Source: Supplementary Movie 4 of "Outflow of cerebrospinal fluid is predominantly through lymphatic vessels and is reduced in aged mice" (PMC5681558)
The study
The authors infuse fluorescent tracers into the CSF of anaesthetised mice and use near-infrared stereomicroscopy to follow where the tracers go, including the lymph nodes and the systemic blood, and compare young and aged animals.

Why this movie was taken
It is the young example (2 months old, female C57BL/6J-Tyrc-J albino) in the age comparison; a companion movie shows an 18-month-old mouse. P40D680, a 40 kDa pegylated near-infrared dye (2.5 µL, 200 µM), was infused into the right lateral ventricle of the brain. The saphenous vein region of the shaved left leg was then imaged noninvasively through the skin, as a peripheral readout of tracer in blood. Single greyscale panel, Cy5 filter set: brightness reports P40D680 plus tissue autofluorescence. A title card comes first. One image every 15 s for about 55 min, 25x; the printed clock starts 5 min after the infusion ended. Scale bar 500 µm.

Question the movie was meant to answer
Does tracer infused into the CSF become detectable in the peripheral blood of a young mouse, and if so, when and how does the signal change over time?

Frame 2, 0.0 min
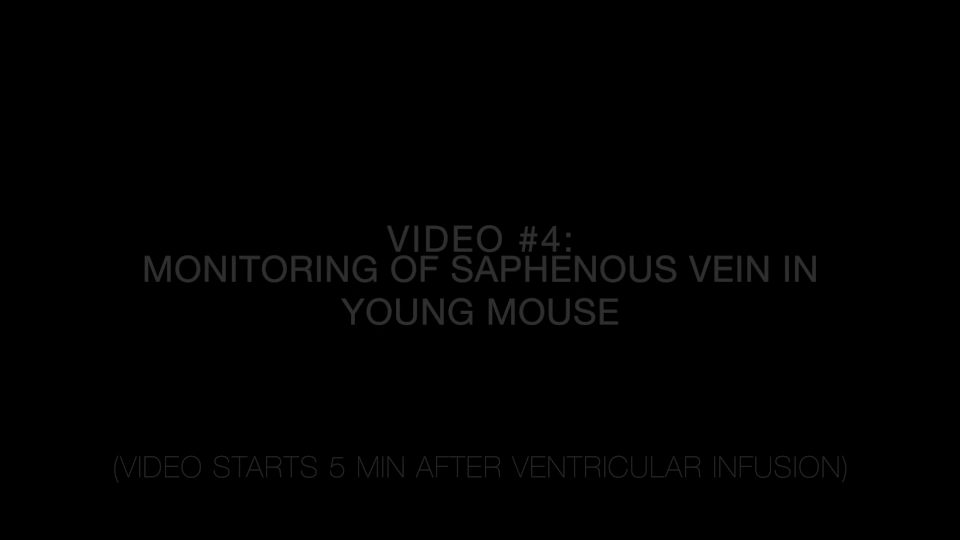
The system is the route by which cerebrospinal fluid leaves the mouse's head and reaches its blood. The choroid plexus secretes CSF into the ventricles, and the fluid passes through the fourth ventricle into the cisterns and subarachnoid space before draining out. Other work supports two kinds of exit: directly into dural venous blood, or along cranial nerves, notably through the cribriform plate, into lymphatics that pass through cervical nodes and empty into the great veins at the base of the neck. Either way, the heart would then distribute the tracer to the whole body, including the leg.

P40D680 suits this test because a 40 kDa PEG should cross blood capillary walls poorly, so it should travel mainly with bulk fluid and, once in plasma, leak out slowly. The saphenous vessels therefore sample systemic blood far from the infusion site. A long delay before they brighten would fit a lymphatic relay, while a prompt rise would favour direct venous entry, though transit within the CSF also adds delay.

This frame is only the title card, so it shows nothing of the leg or its blood. It does say that filming starts 5 min after infusion, by which time the tracer has probably begun spreading through the CSF.

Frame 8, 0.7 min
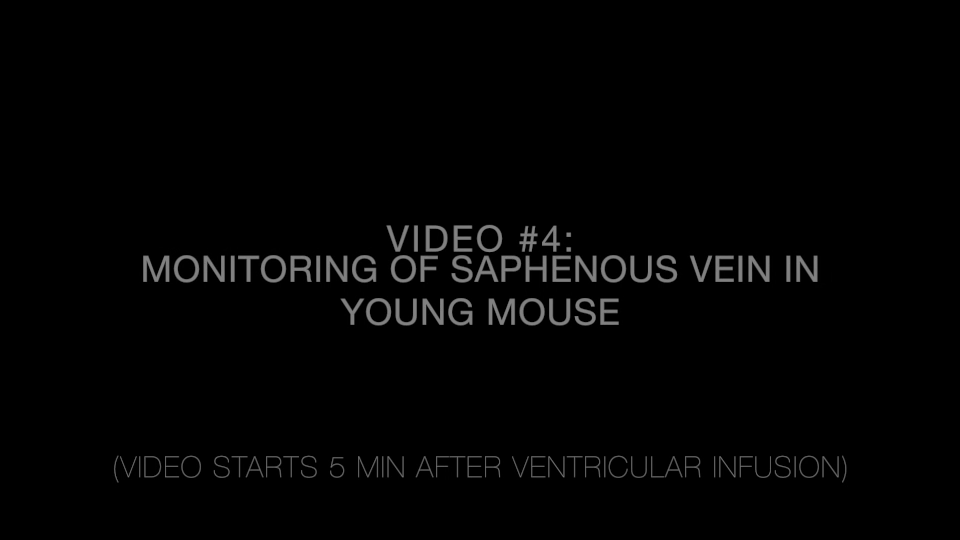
The leg has not yet come into view, so this interval tells us nothing about whether P40D680 has reached the blood. Only the title card is fading in, and its rising brightness is an editing effect, not tracer signal. The labelled 0.7 min is also not physiological time, because the experiment's own clock begins with the first leg image, 5 min after infusion.

What the first leg images will need to supply is a baseline. Skin and muscle autofluoresce weakly in the Cy5 channel, while haemoglobin absorbs some of the light, so tracer-free vessels would probably look no brighter than their surroundings, or even darker. If the saphenous vessels already stand out at the start, tracer would have entered blood within those 5 min; if they do not, their later brightening would date its arrival at detectable levels.

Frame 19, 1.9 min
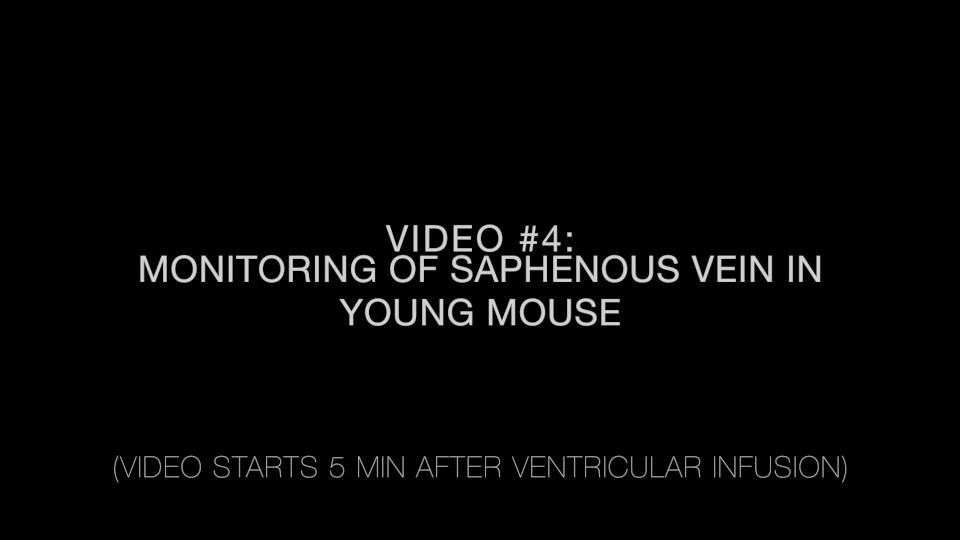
The saphenous vessels are still out of view, and only the title card continues to fade in, so this interval adds no evidence about P40D680 in the blood. The tracer's arrival remains undated, and none of the labelled time so far counts toward a delay.

One point will matter once the leg appears. Blood circulates through a mouse in a matter of seconds, so the trip from the great veins to the leg should add almost nothing to the timing. Any lag in the saphenous signal would therefore mostly reflect the slower steps upstream: spread through the CSF, exit from the head, any passage through lymphatics and nodes, and then build-up in plasma to a level detectable through skin. Because the leg samples only the end of that chain, its signal can time the arrival but cannot by itself identify the exit route.

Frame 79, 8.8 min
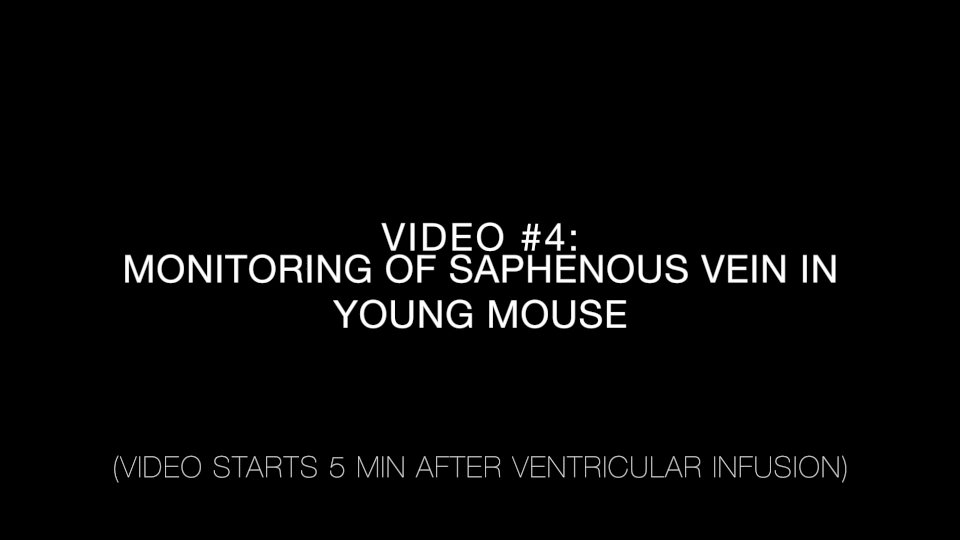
The saphenous vessels have still not been shown, so nothing here reveals whether P40D680 has left the CSF or entered the blood. The title card fills the whole interval, and the labelled 8.8 min cannot be counted as a tracer-free period for this mouse.

When the leg does appear, the shape of the rise will say as much as its start. The plasma level at any moment reflects entry from CSF outflow minus loss through the kidneys, uptake by tissue and slow leakage. A 40 kDa PEG is probably cleared slowly enough to build up over an hour, so sustained outflow should give a steady climb, with a plateau once entry and loss balance. Tracer confined to plasma should brighten the vessels first, whereas a rise spread equally through the surrounding tissue would point to leakage, unresolved skin capillaries or scattered light.

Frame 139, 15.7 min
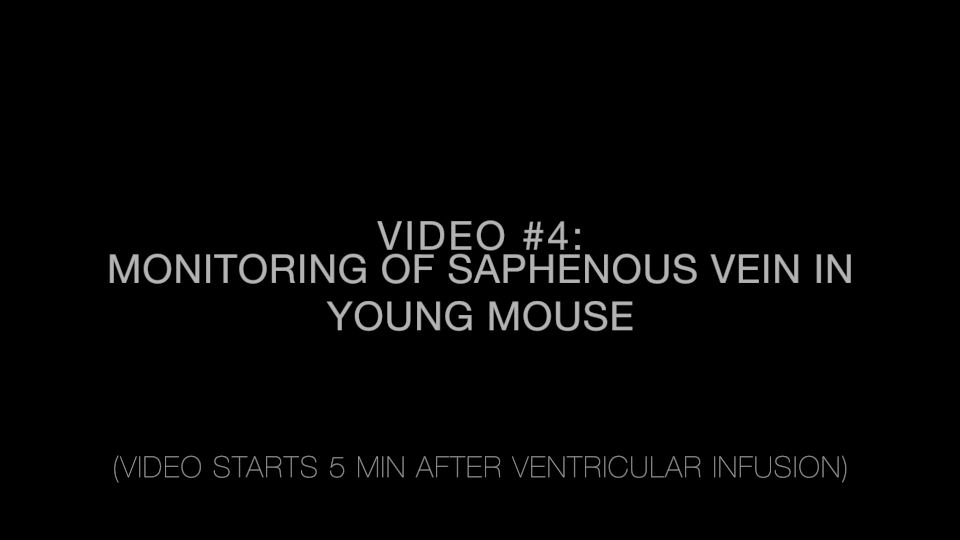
The leg's vessels are still unseen, so the movie has yet to show whether P40D680 has moved from CSF into blood. The title card only begins to fade out at the end of this interval, which is editing and not a loss of tracer, and the labelled 15.7 min still adds nothing to the mouse's own timeline.

The dose sets how faint the blood signal could be. The infusion delivered about 500 pmol (2.5 µL at 200 µM). A young mouse has roughly 1 mL of plasma, so even complete outflow with no loss would give only about 0.5 µM, some 400-fold below the infused concentration. The saphenous readout is sensitive all the same: work with this tracer and this vessel puts its limit near 0.2% of the infused dose (PMC6338719), or about 1 nM in plasma, although a faint vessel may need more than that to be seen by eye. The first visible brightening will therefore mark the crossing of a low threshold, and only a small amount of tracer could have entered blood before it.

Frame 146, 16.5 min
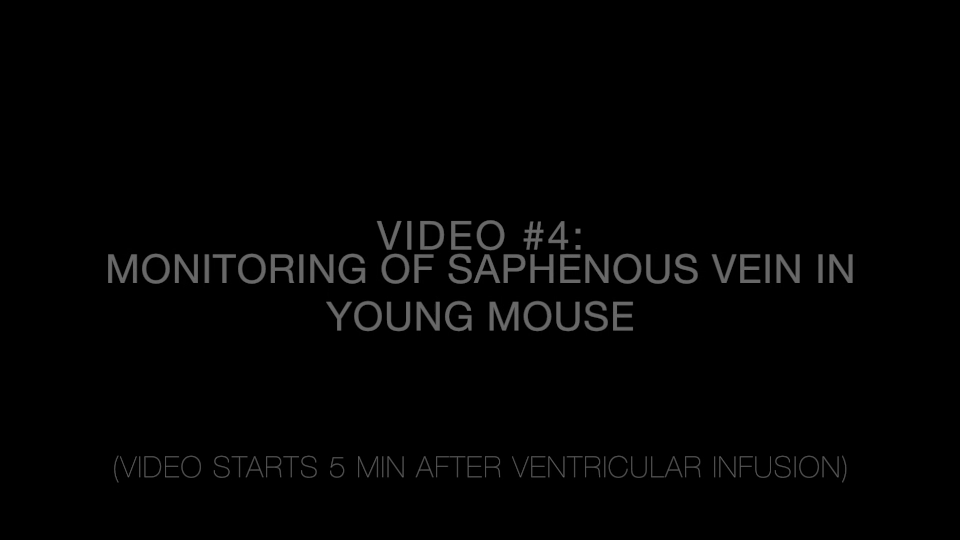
The saphenous vessels are still not in view, so the movie has yet to show whether P40D680 has reached this mouse's blood. Only the title card is fading, which is no more a tracer signal than its fade-in was.

CSF turnover suggests what the coming hour could reveal, but the published mouse rates differ widely. Perfusion methods give about 0.3 to 0.6 µL per minute (PMC9753305, PMC11809428), while direct collection, which misses the fourth ventricle, gives about 0.09 µL per minute (PMC9753305). Against a total volume of about 35 µL (PMC8855808), outflow from the end of infusion to the end of filming could come to anything from about 15% of the CSF to all of it. A sizeable fraction of the tracer could therefore leave within the recording, though not necessarily early, because it starts in a lateral ventricle and must first reach the exits. Anaesthesia can alter CSF secretion and flow, so the timing in this animal may differ from that in an awake mouse.

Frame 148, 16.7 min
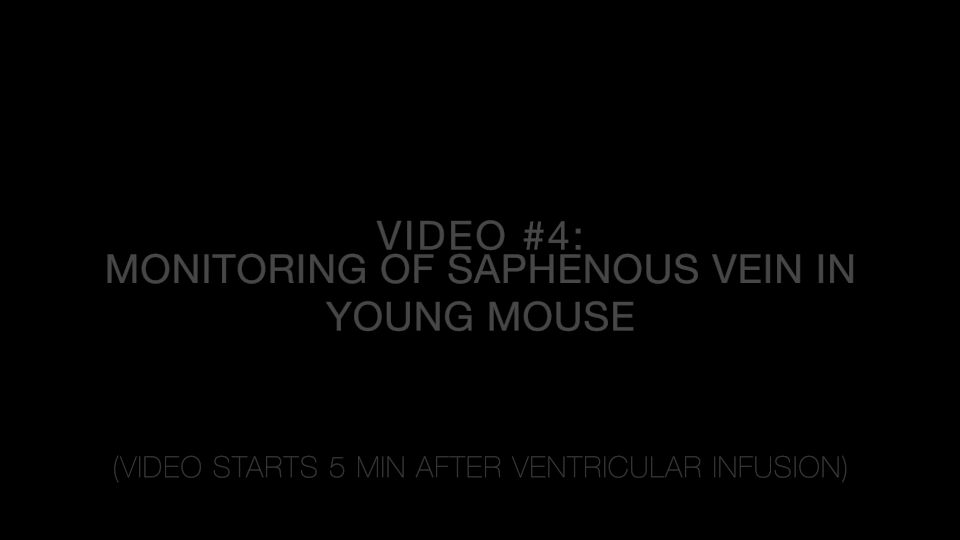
The saphenous vessels remain unseen, so P40D680 can be placed neither in nor out of this mouse's blood. The title card just fades further, and this interval adds nothing to the tracer's timeline.

One expectation is worth setting before the leg appears. The saphenous vein runs beside an artery, and blood crosses the leg's capillaries in seconds. Because little of a 40 kDa PEG should leak out on the way, plasma in both vessels should carry nearly the same tracer level at any moment, so they should brighten together. If the vein looks brighter, that would probably reflect its larger blood volume or shallower position under the skin, not a higher tracer concentration.

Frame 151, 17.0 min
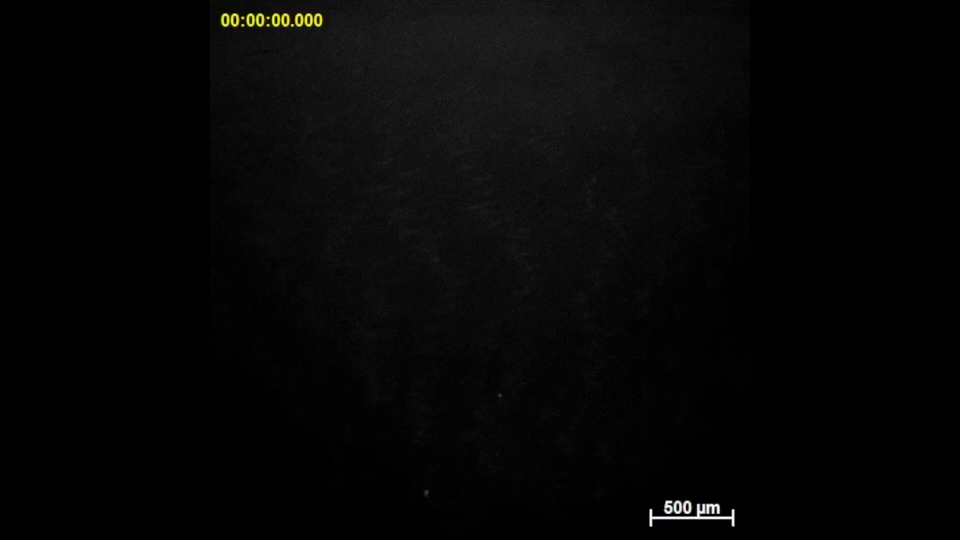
Five minutes after the infusion, the blood in this young mouse's leg does not yet carry enough P40D680 to be detected through the skin. The leg comes into view for the first time, with the printed clock at zero, and no continuous vessel stands out from the nearly dark tissue. The faint short streaks and few specks are probably skin ridges, hair stubble or surface debris with weak autofluorescence. They do not form the smooth, unbroken course expected of a tracer-filled vein.

This dark state gives the baseline for dating arrival. It argues against a large, immediate escape of tracer from the ventricle into blood, since circulation would have carried it to the leg within seconds. It does not exclude a small early leak below the detection threshold, nor does it separate lymphatic from direct venous exit, because tracer may still be travelling through the ventricles and cisterns toward either outlet.

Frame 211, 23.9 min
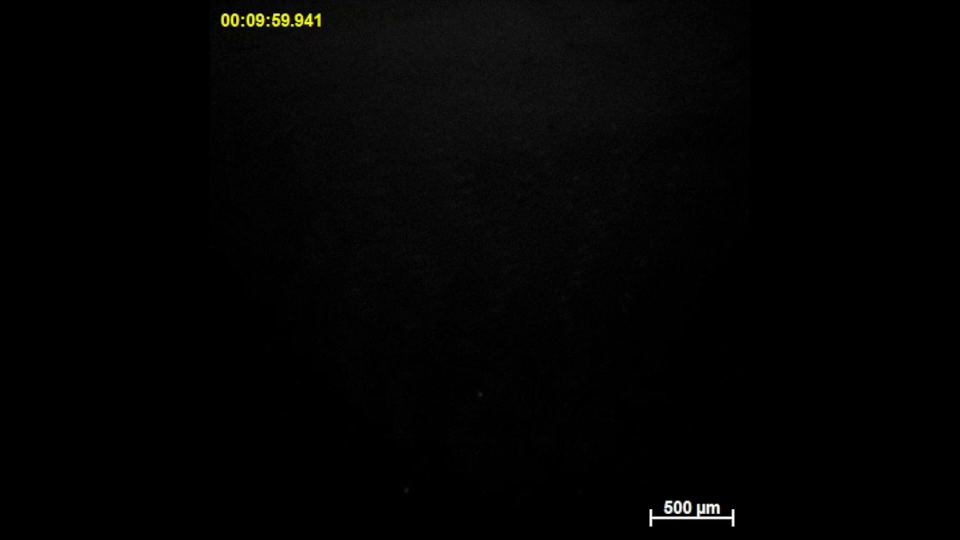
By 15 min after infusion (10 min on the printed clock), P40D680 still has not built up to a visible level in this mouse's peripheral blood. No vessel emerges from the dark leg tissue at any point in the interval. Skin and deeper tissue lose nearly half of their faint starting glow, most of it in the first 5 min. Bleaching of tissue autofluorescence is the likely cause, as reported with this method in other work (PMC6338719). The site where a vessel would show fades in step with its surroundings, so the fade is not hiding more than a very small tracer rise.

Some CSF must have drained since the infusion ended, probably 1 to 9 µL across the published secretion rates. That outflow probably came largely from subarachnoid fluid near the exits, still poor in tracer, while P40D680 was moving through the ventricles and cisterns or already lay in lymphatics short of the blood. The growing lag argues against rapid, bulk entry into venous blood, and fits a lymphatic relay. It does not prove one, because slow transit within the CSF would delay either route.

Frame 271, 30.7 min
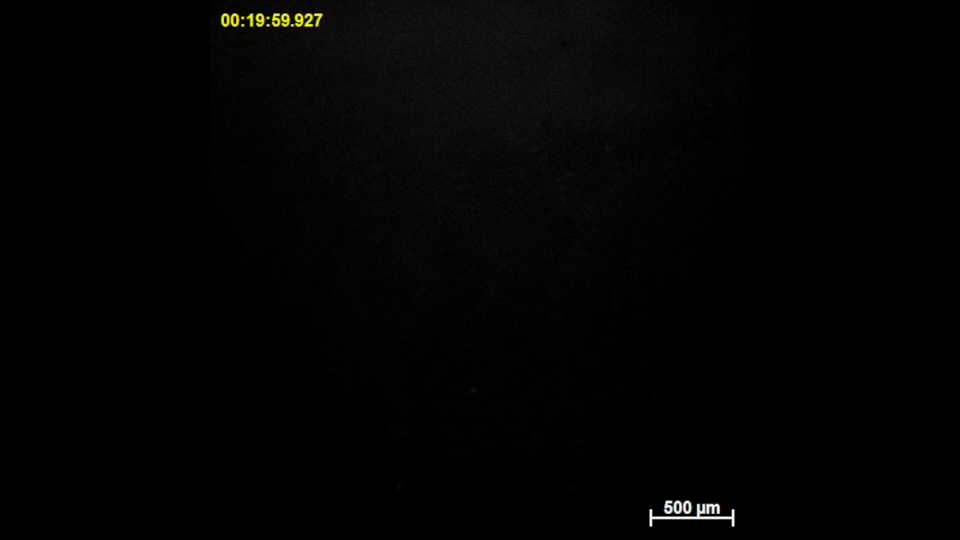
By 25 min after infusion (20 min on the printed clock), the young mouse's peripheral blood still carries too little P40D680 to see. No vessel appears in the leg and the surrounding tissue does not brighten. Tissue glow keeps fading, now more slowly, so even a diffuse rise from tracer in skin capillaries is not evident, though a very small one could be masked.

The longer silence now constrains the upstream steps. Suppose the tracer had been well mixed in the CSF and drained straight into blood: even the lowest published secretion rate would by now have put about 6% of the dose, some 30 nM, into plasma. That is well above the limit of about 0.2% of the dose reported for this vessel and tracer (PMC6338719). Nearly all the P40D680 has therefore probably not reached blood. It could still be in the ventricles and cisterns, or be held in lymphatics and nodes; anaesthesia may also have slowed outflow. The delay fits a lymphatic relay better than prompt venous entry of well-mixed CSF, without showing the route.

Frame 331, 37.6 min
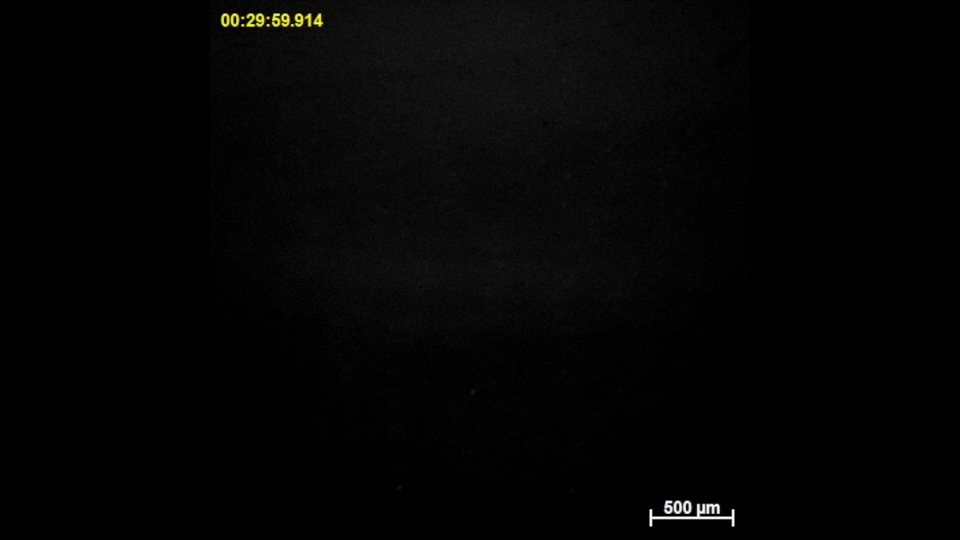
P40D680 now reaches a detectable level in this young mouse's peripheral blood. The background stops fading at about 20 to 21 min on the printed clock, and at about 22 to 23 min, or 27 to 28 min after infusion, a faint, broad band begins to rise out of the dark leg tissue. At first it is only just above the background; by 25 min it is brightening steadily, and by 30 min its site is about three times as bright as at 20 min. The band strengthens in one place and crosses the leg continuously, as a buried vessel would, whereas bleaching or defocus would not produce it. Fainter parallel bands lie beside it by 30 min. The soft edges fit light scattered by the overlying skin. The tissue nearby also lifts, less strongly, perhaps from scatter or tracer in skin capillaries.

The gradual onset suggests that plasma is being loaded by sustained outflow from the CSF, with no sudden bolus. The rise steepens from one minute to the next, so delivery to blood is probably still increasing. A lag of about 27 min fits transit through the CSF followed by a lymphatic relay, but the leg cannot reveal the route.

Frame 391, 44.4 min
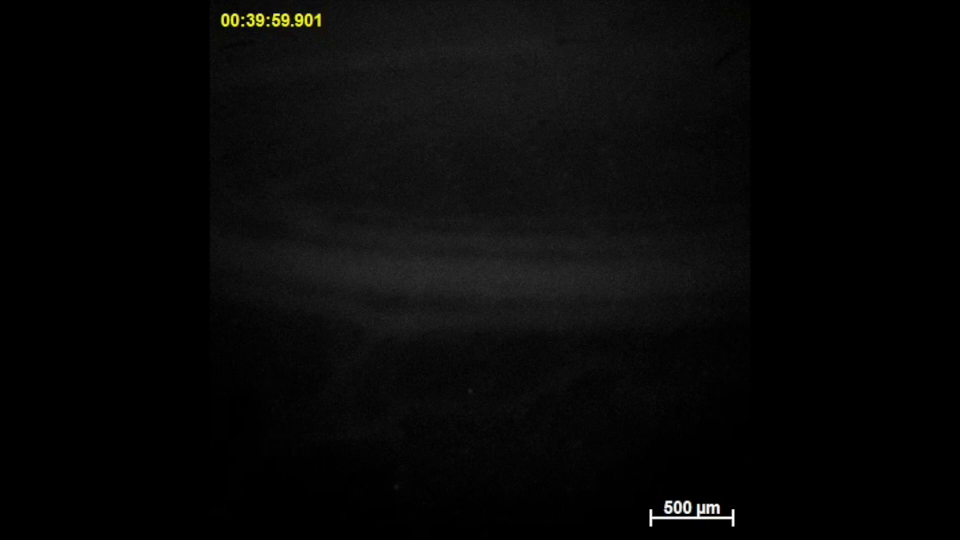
P40D680 is accumulating ever faster in this young mouse's systemic blood. From 30 to 40 min on the printed clock (35 to 45 min after infusion), the band in the leg brightens in place, nearly tripling, and sharpens into a broad central vessel, probably the saphenous vein, flanked by narrower parallel bands that may be its companion artery and smaller veins. These brighten over the same minutes, as expected if one well-mixed plasma pool fills them all. Finer vessels follow: by about 36 min a side branch leaves the bundle and a winding small vessel shows beyond it, and both are plain by 40 min. They are thinner and hold less plasma, so they probably become visible only at a higher tracer concentration.

The rise has no sudden step and no plateau, so tracer entry from CSF outflow exceeds loss from plasma. The vessels gain more than the surrounding tissue, which fits a 40 kDa PEG staying largely in plasma; the weaker tissue rise is probably skin capillaries and scattered light, with some leakage possible. Late onset followed by a sustained climb fits lymphatic delivery, but slow CSF transit before direct venous exit could look similar here.

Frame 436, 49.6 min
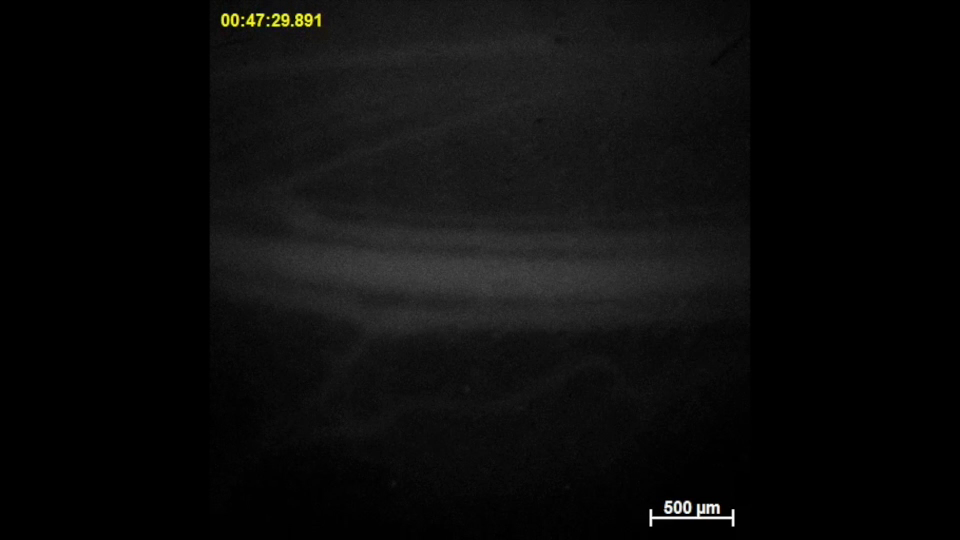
P40D680 is still accumulating in this young mouse's blood between 45 and 52.5 min after infusion. The central vessel gains about another 60% and its parallel companions brighten with it, without a plateau, so outflow from the CSF still delivers tracer to plasma faster than it is lost.

The side branch and the winding small vessel strengthen roughly in proportion to the central vessel. This is what a shared plasma pool predicts, and it makes a separate, later-filling channel such as a lymphatic less likely. A thin oblique branch joining the companion on the other side also comes into view. It is first seen at about 41 min on the printed clock, weakens, then becomes sharp at about 47 min, while a thin band beside the same companion blurs out over those minutes. Opposite changes in neighbouring vessels cannot come from one plasma level, so they are probably a small shift in focus between depths, and the branch's appearance does not time the tracer.

The tissue beyond the bundle stays at less than half the brightness of the central vessel and the vessels keep distinct outlines, which argues against heavy leakage. The strips between the parallel vessels are only modestly darker, probably because light scatters into them.

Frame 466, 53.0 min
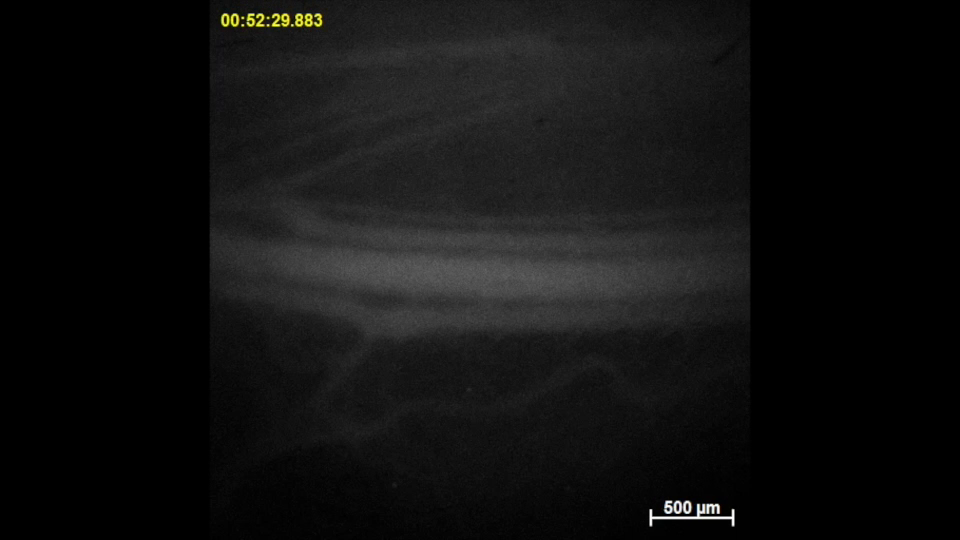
P40D680 is accumulating in this young mouse's blood at its fastest rate so far by 57.5 min after infusion (52.5 min on the printed clock). The central vessel gains more than a third in these 5 min and its companions brighten with it, with no plateau, so outflow from the CSF probably still outpaces loss from plasma nearly an hour on.

The smaller vessels stand out as a connected network. The side branch and the winding vessel meet in a continuous course that joins the main bundle, the oblique branch stays sharp, and the thin band beside the companion next to the central vessel is resolved again. These vessels were presumably perfused all along; rising plasma tracer and better focus make them distinct.

The tissue away from the vessels also brightens, gaining roughly a quarter to a third as much as the central vessel, but stays clearly darker. Most tracer therefore still appears to be intravascular, although scatter, skin capillaries and slow leakage cannot be separated. For this mouse, then, CSF tracer becomes detectable in peripheral blood about 27 min after infusion and then climbs at an increasing rate. That time course fits lymphatic delivery, but the leg alone cannot establish the route.

